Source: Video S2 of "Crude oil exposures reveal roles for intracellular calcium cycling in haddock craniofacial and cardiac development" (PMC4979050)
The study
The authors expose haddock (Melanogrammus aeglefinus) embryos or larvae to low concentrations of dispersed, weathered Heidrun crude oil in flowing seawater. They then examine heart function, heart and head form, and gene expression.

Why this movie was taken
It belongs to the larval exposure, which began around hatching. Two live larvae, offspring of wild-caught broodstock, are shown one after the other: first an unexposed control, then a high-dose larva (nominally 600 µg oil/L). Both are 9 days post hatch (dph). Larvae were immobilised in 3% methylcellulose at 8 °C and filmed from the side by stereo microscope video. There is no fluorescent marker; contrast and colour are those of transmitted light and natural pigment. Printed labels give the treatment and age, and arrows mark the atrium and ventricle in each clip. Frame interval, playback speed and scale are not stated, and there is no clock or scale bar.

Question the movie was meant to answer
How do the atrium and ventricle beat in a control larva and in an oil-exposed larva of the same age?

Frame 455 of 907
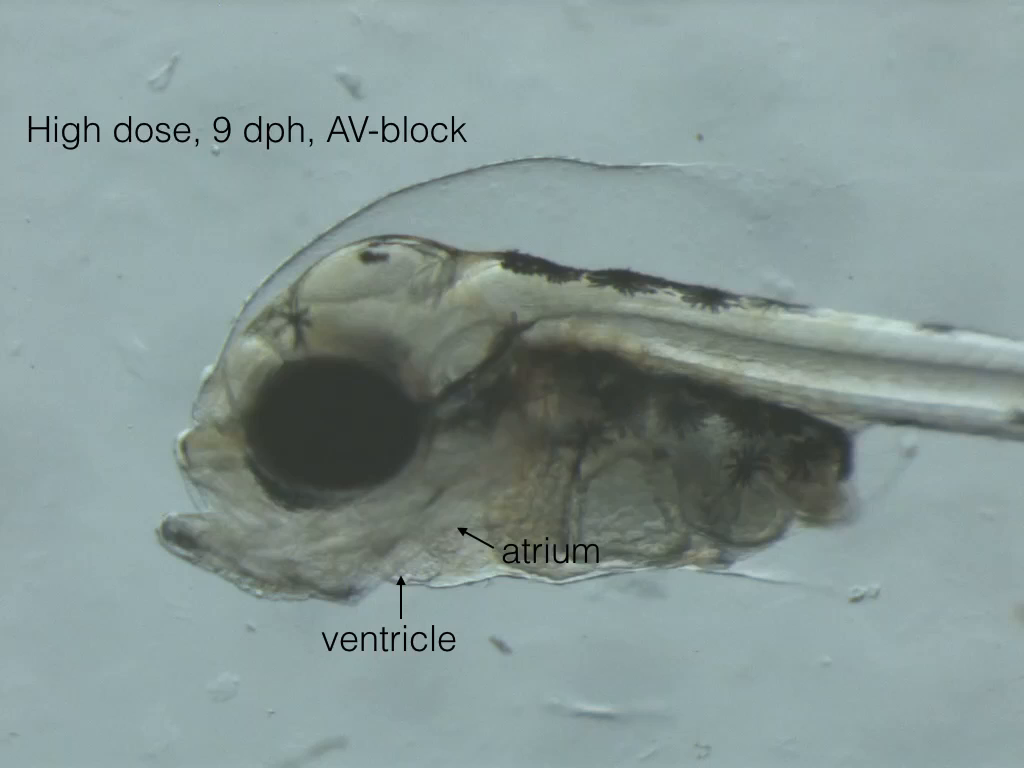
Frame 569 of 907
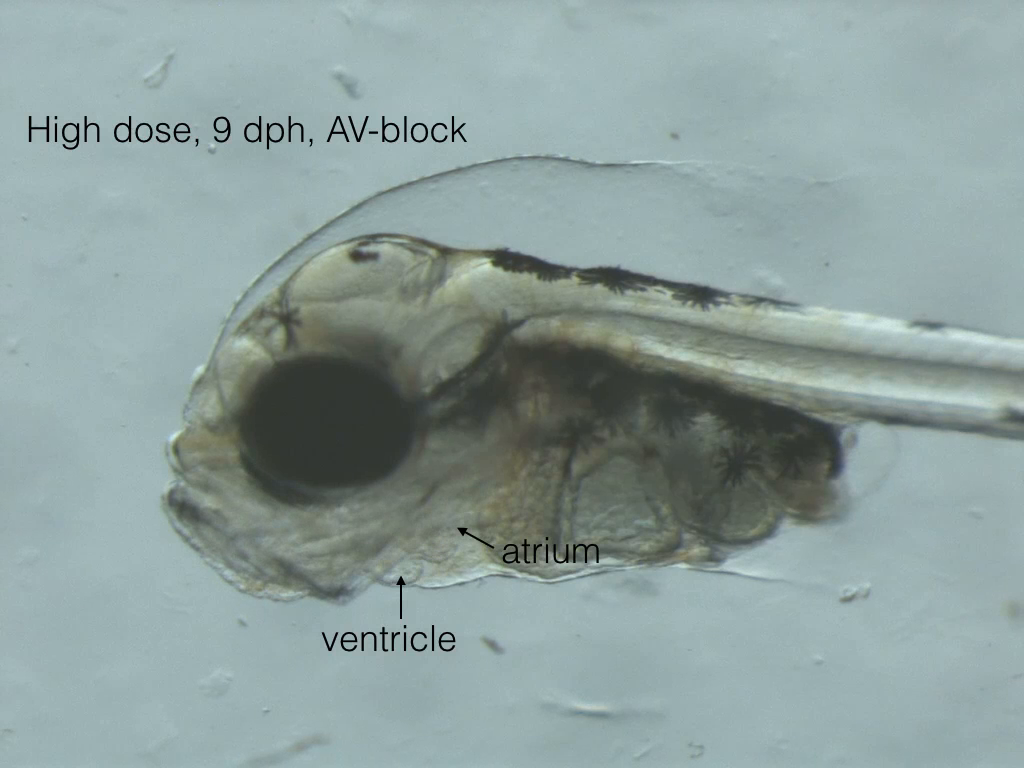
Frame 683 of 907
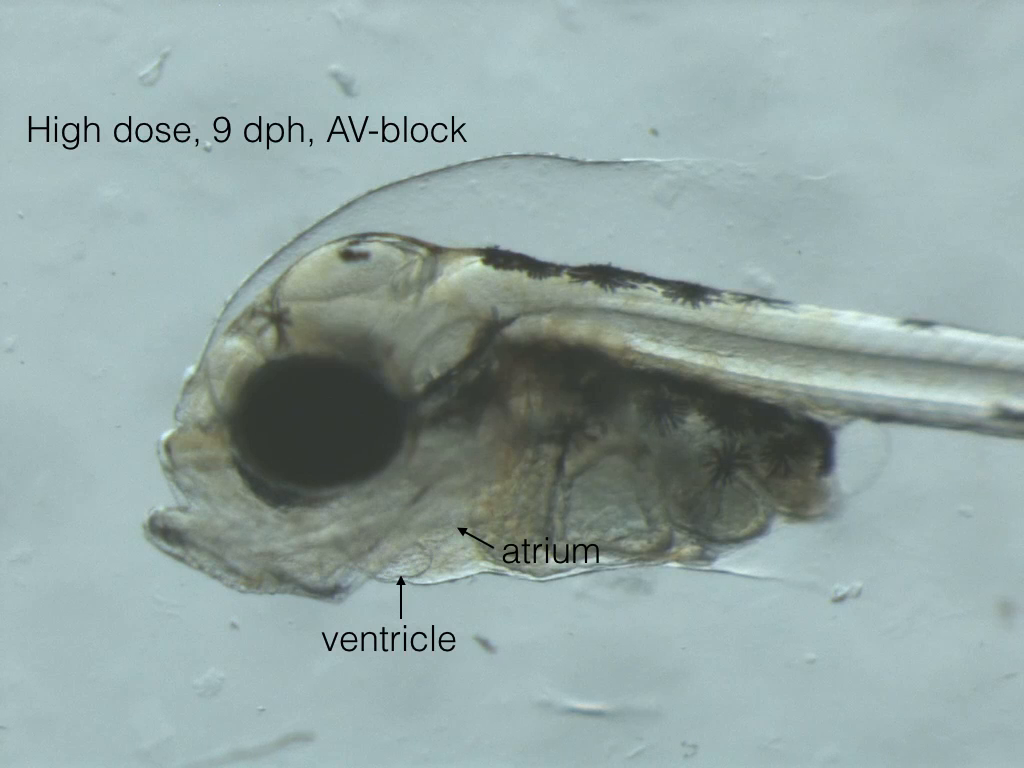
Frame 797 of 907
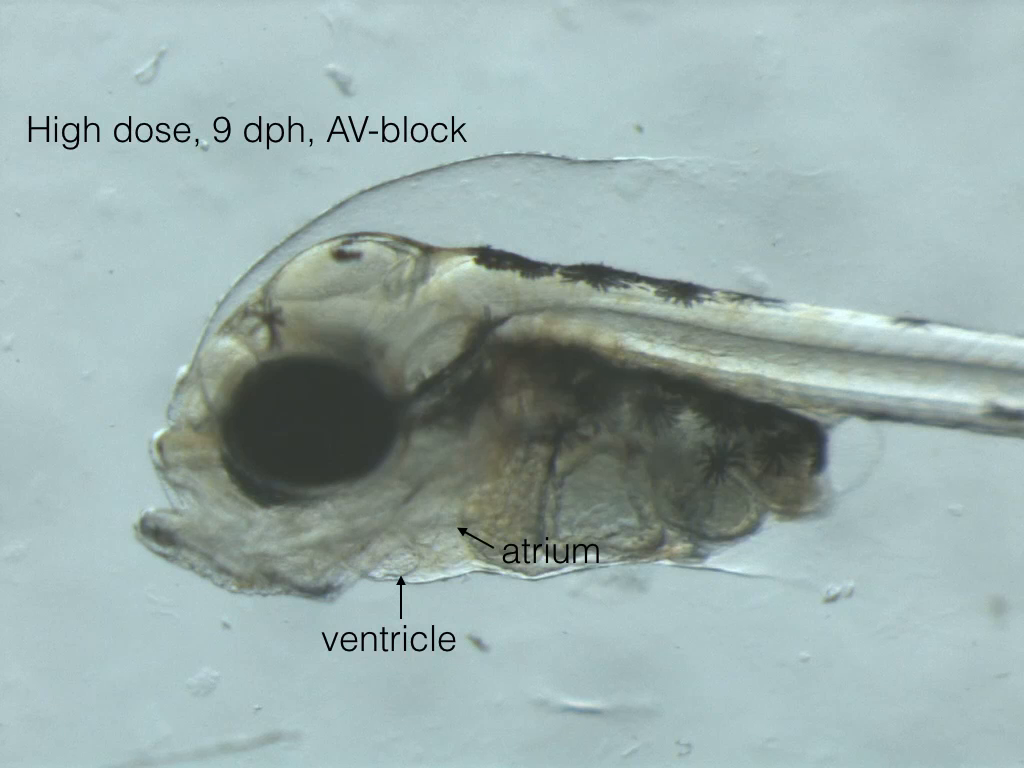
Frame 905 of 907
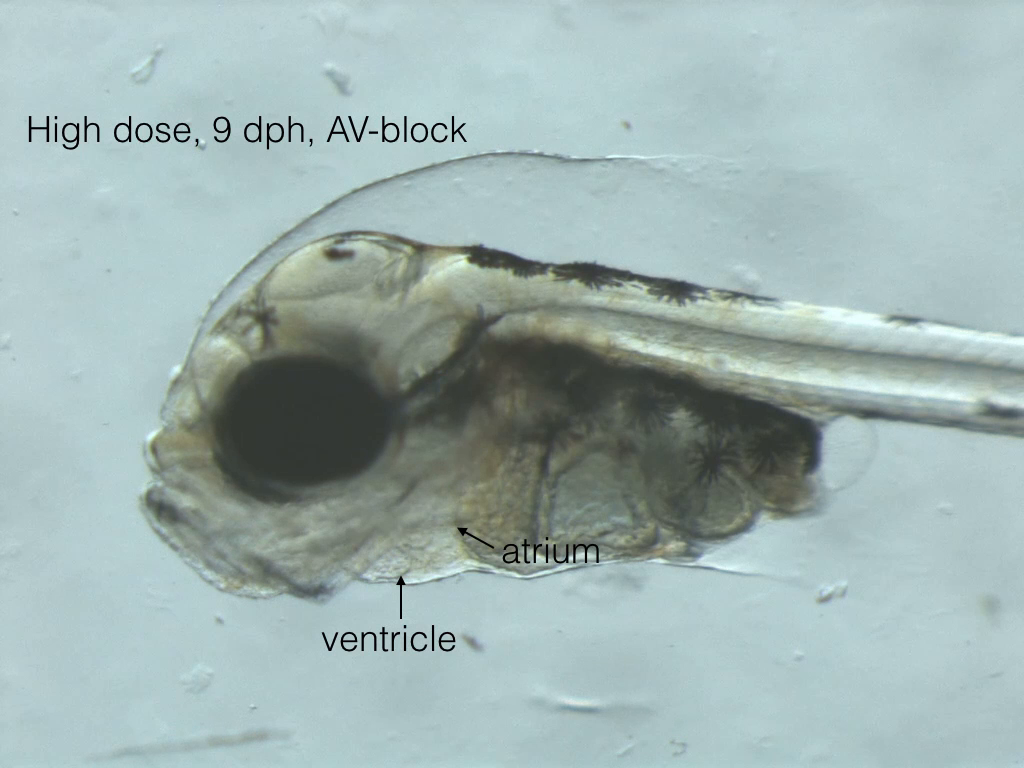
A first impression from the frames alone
The block moves between 2:1 and 3:2 conduction, with never three ventricular beats in sequence. From the notes' beat timing, the first five ventricular gaps are all about 36 frames. Contractions near 664, 716 and 808 then end gaps of only 16 to 20 frames, and each is followed by a 36-frame gap. The pattern is therefore 2:1 broken by single 3:2 groups, while the atrium keeps its period of about 18 frames. Inference: the tissue that fails is close to its recovery limit at this atrial rate, so small variation in recovery or atrial timing lets one extra impulse through but not two. Complete block would not give this. The AV-block label does not describe the pattern. Three short gaps are few, and all three falling in the last eight of thirteen gaps could be chance.

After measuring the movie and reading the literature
Oiled larva's ventricle skips beats in mixed pattern
In one oil-exposed haddock larva the ventricle answers every second atrial beat, but three times it answers two in a row before skipping again; the paper already describes this partial block as ranging from random skips to regular every-other-beat skipping.

Three things the larger claim needs could not be tested: a change of heart rate or voltage record, conduction delay at better than 4-frame sampling, and a second larva with block.

What is seen is simple. In the one exposed larva filmed, the ventricle contracts 14 times between frames 465 and 879. Ten of 13 gaps last 35-38 frames and three last 17-19, ending near 664, 717 and 807. All 14 beats fall within 1.5 frames of an 18.03-frame clock. That clock was fitted to the ventricle, so it is not independent of it. Separate support for an atrial rhythm is an 18.2-frame peak in one atrial patch and what the eye sees: an atrial contraction before each of the three early beats, and an unanswered one after each. Automatic atrial traces failed, and background tissue carries some of the same rhythm.

The best reading is second-degree atrioventricular block, mostly 2:1 with three 3:2 groups, an atrial-to-ventricular ratio of about 1.77. The control ventricle keeps step with its atrium; one apparent pause was a detector error, with contractions visible near 177, 197 and 217.

The reader's further ideas go beyond the data. 'Never three in sequence' would arise by chance in 58% of shuffles, and five long gaps at the start in 20%. That the conducting tissue is near its recovery limit is plausible and untested. Whether the delay grows before a dropped beat is below the sampling. One detail is worth keeping: in 10 of 10 long gaps the ventricle is relaxed during the missed beat, whereas in terfenadine-treated zebrafish it stays contracted. This argues against a sustained contraction, but does not locate the failure.

The paper covers most of this. It says the arrhythmia ranged from random skips to regular 2:1 partial block, and Figure S10B plots high-dose larvae near 1.35, 1.85-1.88 and 2.0. Ratios just under 2 are what occasional extra conducted beats produce. Figures 5, 6 and 8 hold no rhythm trace; Figure 8C marks two larvae with block. Partial 2:1 block from tricyclic PAHs was known in zebrafish, and 2:1 block mixed with other sequences is classical cardiology. What remains new is the beat order in one clip of 13 gaps. The on-screen label is incomplete, but the paper's text is not misleading. Interest is low.

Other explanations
1. Complete block with an independent ventricular rhythm: about 2%. For: the clock was fitted to the ventricle, so the locking is not fully independent. Against: mixed one- and two-cycle gaps on one clock, and visible atrial contractions before 3 of 3 short-gap beats.

2. Short-gap beats are ventricular premature beats: about 5%. For: no electrical record. Against: residuals of +1.4, +0.3 and +0.1 frames, a preceding atrial contraction in 3 of 3, full refilling between.

3. Repeated frames, splices or drift: about 1%. For: repeats and drift exist. Against: repeats last 2-4 frames, full contraction and refilling are seen, and the clock runs on through 3 of 3 short gaps.

4. Mobitz I or type II: cannot be decided. A 3:2 group can in principle tell them apart, pure 2:1 cannot; here any delay change is below sampling.

5. Failure in the AV canal or electrical refractoriness of the ventricle: undecided. In terfenadine-treated zebrafish the ventricle stays contracted during the missed beat; here it is relaxed in 10 of 10 long gaps. This speaks against a sustained contraction but not against electrical refractoriness.

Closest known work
Nearest: PMC4979050 (source, opened in passages). Same exposure and same block, described from random skips to 2:1 with intermediate A/V ratios plotted. Left as new: only the beat order in this one clip (three 3:2 groups).

PMC1315066 (opened in passages): tricyclic PAHs in zebrafish give bradycardia, partial 2:1 and complete AV block. Same kind of block; 3:2 not found in the passages.

PMC8533351 (opened in passages): terfenadine, zebrafish larvae, 2:1 block, A-V ratio 0.51 ± 0.11; ventricle stays contracted in the missed beat, unlike here.

PMC5302885 (opened in passages): haddock larval AV block at 9 dph without change in cardiac E-C coupling genes then; no beat pattern.

PMC10969970 (opened in passages): 2:1 block in popdc1 mutant zebrafish hearts under pacing or adrenergic stress; different cause.

PMC11390567 (opened in passages) and PMC11604727 (opened in passages): definitions; 2:1 with intermittent other sequences is classical.

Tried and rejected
Registration on the gut locked onto printed labels; the head region was used instead. Principal components of chamber patches gave no clean single-beat traces. Template scoring gave extra or missed ventricular peaks before about frame 640 (for example 490, 557) and a small extra one at 683, and irregular atrial gaps of 7.5-52 frames, so there is no automatic beat-by-beat atrial trace. Wall tracking disagreed between rows around 640-655 and 779-793; those beats, including the first and third short gaps, rest on kymographs and sheets. The exposed ventricle patch spectrum peaked first at 46 frames, and a gut background patch also peaked near 37 and 18, so spectra alone do not prove the rhythm. Delay lengthening was below sampling. 'Never three in a row' was uninformative (58%). A 48-frame ventricular gap in the control was a detector error.

